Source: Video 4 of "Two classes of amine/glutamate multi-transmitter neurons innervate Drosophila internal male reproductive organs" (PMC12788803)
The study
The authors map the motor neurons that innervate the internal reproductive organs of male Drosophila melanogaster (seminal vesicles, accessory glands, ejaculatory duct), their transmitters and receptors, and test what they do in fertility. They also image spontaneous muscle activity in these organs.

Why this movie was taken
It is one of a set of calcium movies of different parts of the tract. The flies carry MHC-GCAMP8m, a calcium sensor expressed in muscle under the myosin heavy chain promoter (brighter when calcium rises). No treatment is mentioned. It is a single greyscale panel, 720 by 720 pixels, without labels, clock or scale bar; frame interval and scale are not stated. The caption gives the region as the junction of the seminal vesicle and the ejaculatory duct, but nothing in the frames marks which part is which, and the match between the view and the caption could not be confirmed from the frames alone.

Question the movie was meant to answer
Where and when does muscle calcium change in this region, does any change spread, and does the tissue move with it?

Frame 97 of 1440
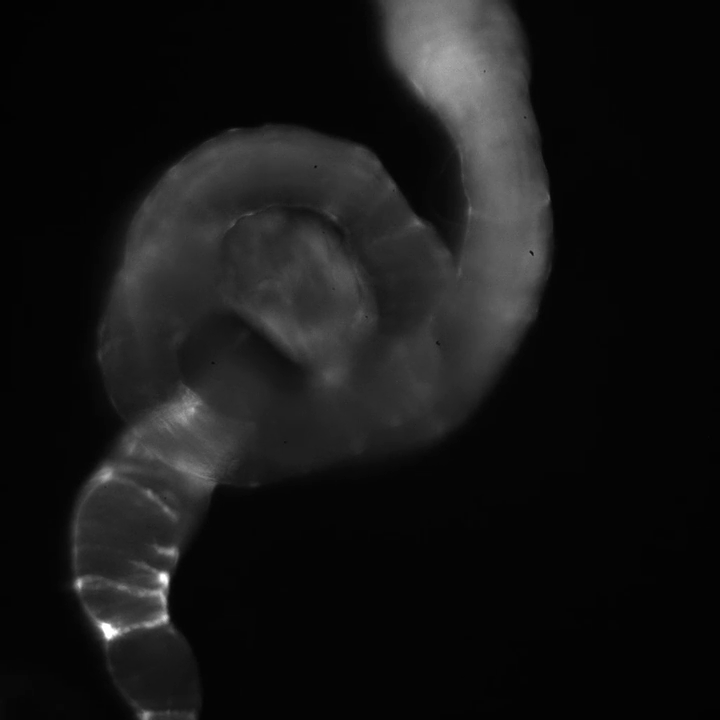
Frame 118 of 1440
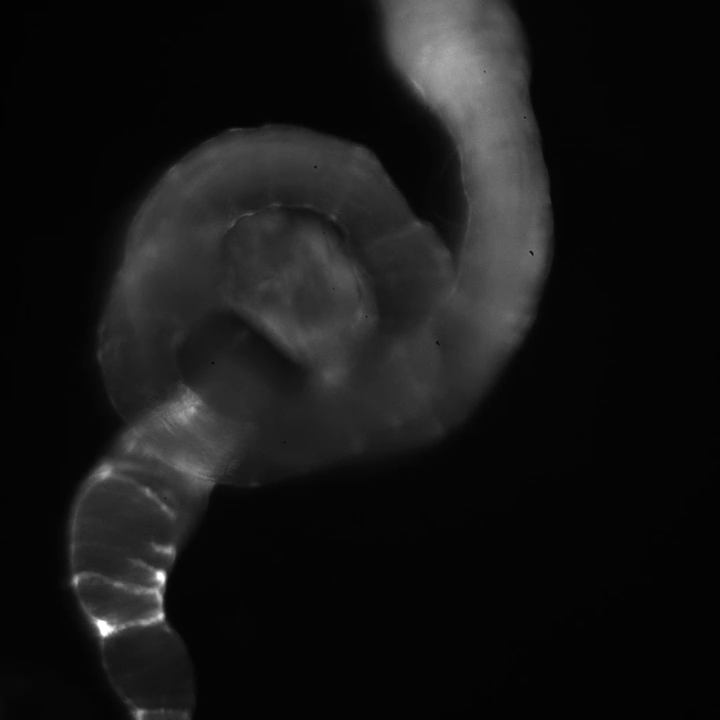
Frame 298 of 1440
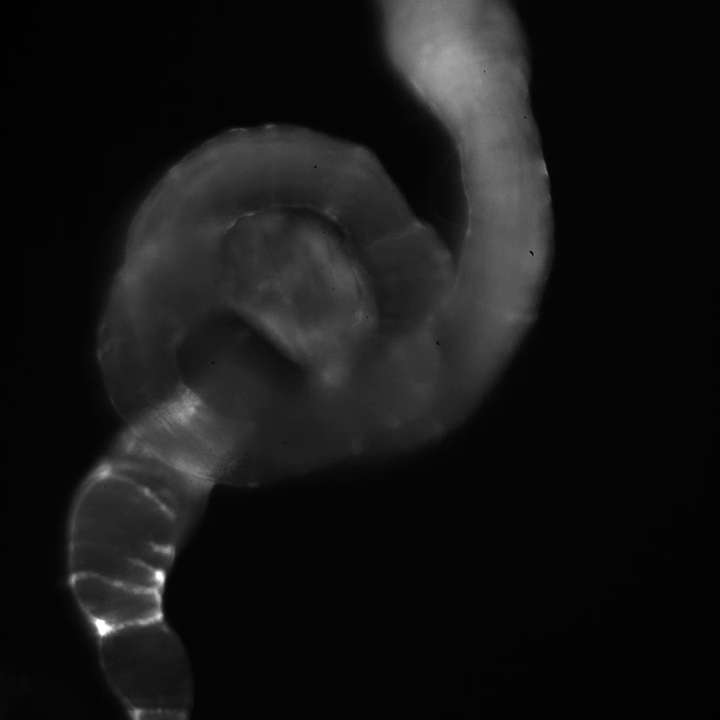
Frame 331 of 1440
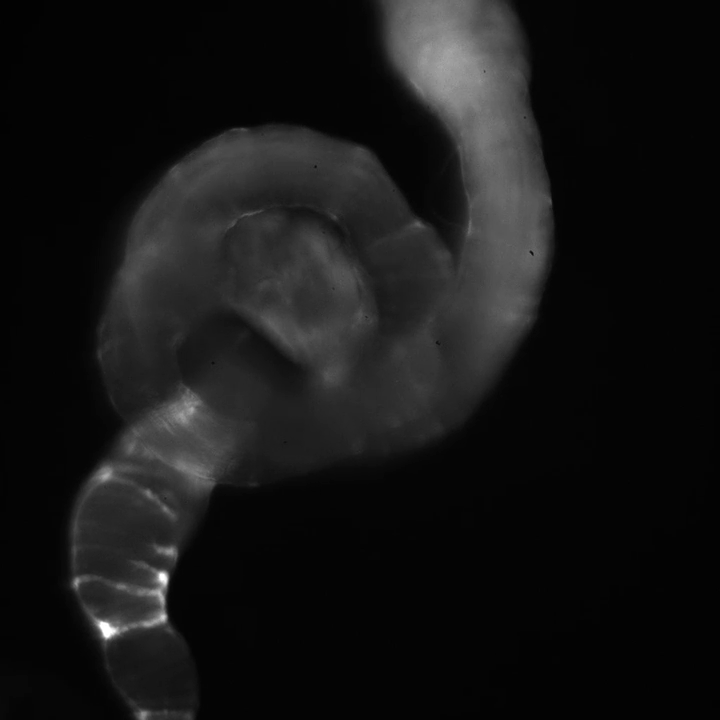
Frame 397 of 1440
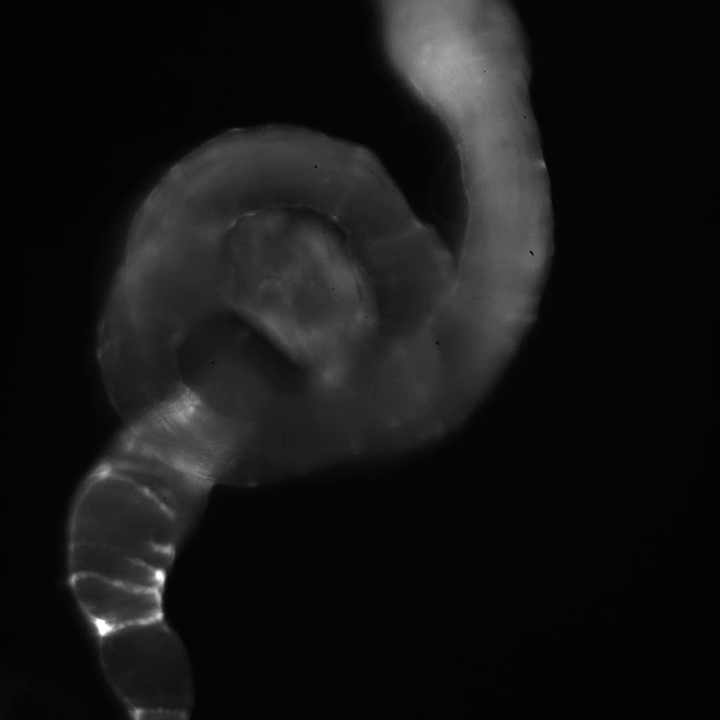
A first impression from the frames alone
Concave-side swings come faster and faster, run as a small regular train, then stop abruptly. Seen: the swing peaks recorded in the notes are at 46, 97, 334, 490, 574, 616, 670, 706, 739, 778 and 1180. From 97 on, the intervals are about 237, 156, 84, 42, 54, 36, 33 and 39 frames, then a gap of about 400. The swings in the fast train are smaller than the earlier single ones. The notes treated the regular train as a separate episode, but the whole list looks like an accelerating bout followed by silence. Inference: an excitable source outside the view may build up to a rhythmic burst and then become refractory or lose its drive. Smaller amplitude at high rate would fit incomplete recovery of muscle force or of the tube's elastic position. The alternative is chance clustering of about 11 events. The first short interval (46 to 97) does not belong to the trend, and there is only one bout.

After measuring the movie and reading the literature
Fly duct swings bunch together, then fade
In one recording of an isolated male fly reproductive tract, a narrow tube swung sideways 12 times, bunching into a train of small, partly fused swings that faded out; at 7 of the 12 swings no muscle in view lit up.

The claim of an accelerating bout is weak. It rests on one bout in one movie; removing any one of six of its 12 swings takes the shuffle test to p = 0.10-0.35. None of five other movies repeats it, and Video 6 slows before stopping. The bunching itself is real: seven events in 300 frames (p about 0.01, tested after the fact).

The swings are real. Tracking the far lobe of the narrow tube against its attachment recovers all 11 swings the reader listed, plus one missed near 841. They reach up to 6.4 pixels against noise of 0.06, and the coil and right duct do not follow. No swing above one pixel was missed in the long gaps.

Two details change. The bout fades, with the tube drifting back until about frame 900, instead of stopping abruptly. And the fast swings at 670-739 reach nearly as far as single ones, but the tube no longer returns between them, so each excursion is small. Partial fusion of successive pulls is the simplest reading. Adding up single swings falls short in the troughs and overshoots at frame 823, so raised tone or changing drive may contribute. Recovery of force and refractoriness were not tested.

What pulls the tube? At 7 of 12 swings no muscle band in the visible lower tube lights up, at a sensitivity that recovers an added 30% band; 4 of 12 do have a local transient and one is ambiguous. An out-of-view pull is therefore likely for most swings, but its source was not seen. Local fibres matter too: 5 of 11 local transients fall within nine frames of a swing onset, against 1.7 expected (p = 0.022), and one accompanies a reverse bend the reader did not list. Whether these fibres cause the swing or respond to stretch is unknown. In Video 6, averages over junction pulses show neighbouring ducts moving by about two pixels, so remote pulling is possible in such a preparation. Comparing rates between movies assumes equal frame intervals, which are not given.

The source paper calls the sphincter an autonomous pacemaker; in the passages read it gives no intervals, bouts or displacement. I opened Figure 1, Figure 4-figure supplement 4 and the MDAR checklist; none shows this experiment. The nearest paper opened, on the isolated female fly tract, already describes myogenic bursts, pauses and coupled movement (PMC1526757). What is left is one male example with a partly fused, fading train. The view also resembles testis and seminal vesicle more than its caption says, so the organ is uncertain.

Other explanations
(a) Irregular bunching with no real acceleration, 0.55. For: 1 bout, drop-one failure for 6 of 12 swings, first interval off trend, 0 of 5 movies repeat it. Against: near-monotonic order from 97 to 739 (p = 0.0017 for that hand-picked stretch).
(b) Local fibres in the visible tube drive all swings, 0.15. For: 4 of 12 swings have a transient, above chance; the 622 band fits the reverse bend. Against: 7 of 12 have none at a sensitivity that detects +30%; transients at 918, 1288 and 1372 come with little or no swing.
(c) Raised tone or slow relaxation holds the tube and shrinks swings, 0.3 and compatible with the preferred reading. For: plateau above linear sum, falling rise speed. Against: no sustained in-view rise was seen in the registered traces.
(d) Photodamage or run-down ends the bout, 0.15. For: brightness of the right duct falls about 13%, and Video 6 pulses weaken and stop. Against: a 5 px swing returns at 1180.
(e) Stage or focus movement, splices or compression: not supported. Coil and right duct do not follow, no duplicate frames, key-frame spikes lie elsewhere.

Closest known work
Nearest: PMC1526757 (opened by keyword; isolated female Drosophila tract): contractions come in myogenic bursts separated by quiet periods (peritoneal sheath 5.7/min, about 1.1 bouts/min), and movement passes to mechanically coupled organs. Same: spontaneous bouts, pauses, passive movement. Left as new: the male tract, and a partly fused, fading train of tube swings, in one movie; shortening intervals are not established.
PMC10146185 (opened by keyword; Rhodnius male): isolated SV, accessory gland and duct contract myogenically at about 5-6/min, some small and some larger; no bout structure in the passages read.
PMC12788803 (source, opened): pacemaker claim, no interval analysis found.
PMC6381147 (search abstract only; Bombyx): peptides control male gonoducts.
Norville et al. 2010, cited for nerve-independent ED waves, was not found in the search and not read.

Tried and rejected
Acceleration: fails drop-one for 6 of 12 swings, not repeated. First local-transient count (8, with 4 near swings, p = 0.038) missed transients at 592, 766 and 1372; recounted as 5 of 11 (p = 0.001, 0.022, 0.014 at tolerance 6, 9, 12 frames). My earlier statement that 670 lacks a transient is withdrawn (0.10, ambiguous). First registration failed on an argument. Rigidly registered brightness images left edge movement, including at y=719, hence the a check test with quiet and injected controls. Linear summation as sole cause of the plateau: insufficient. Lower-edge ring as driver: no brightening in frames sampled. Video 7 lower tube: no usable pulse series; its lobe peaks are double-counted plateaus.

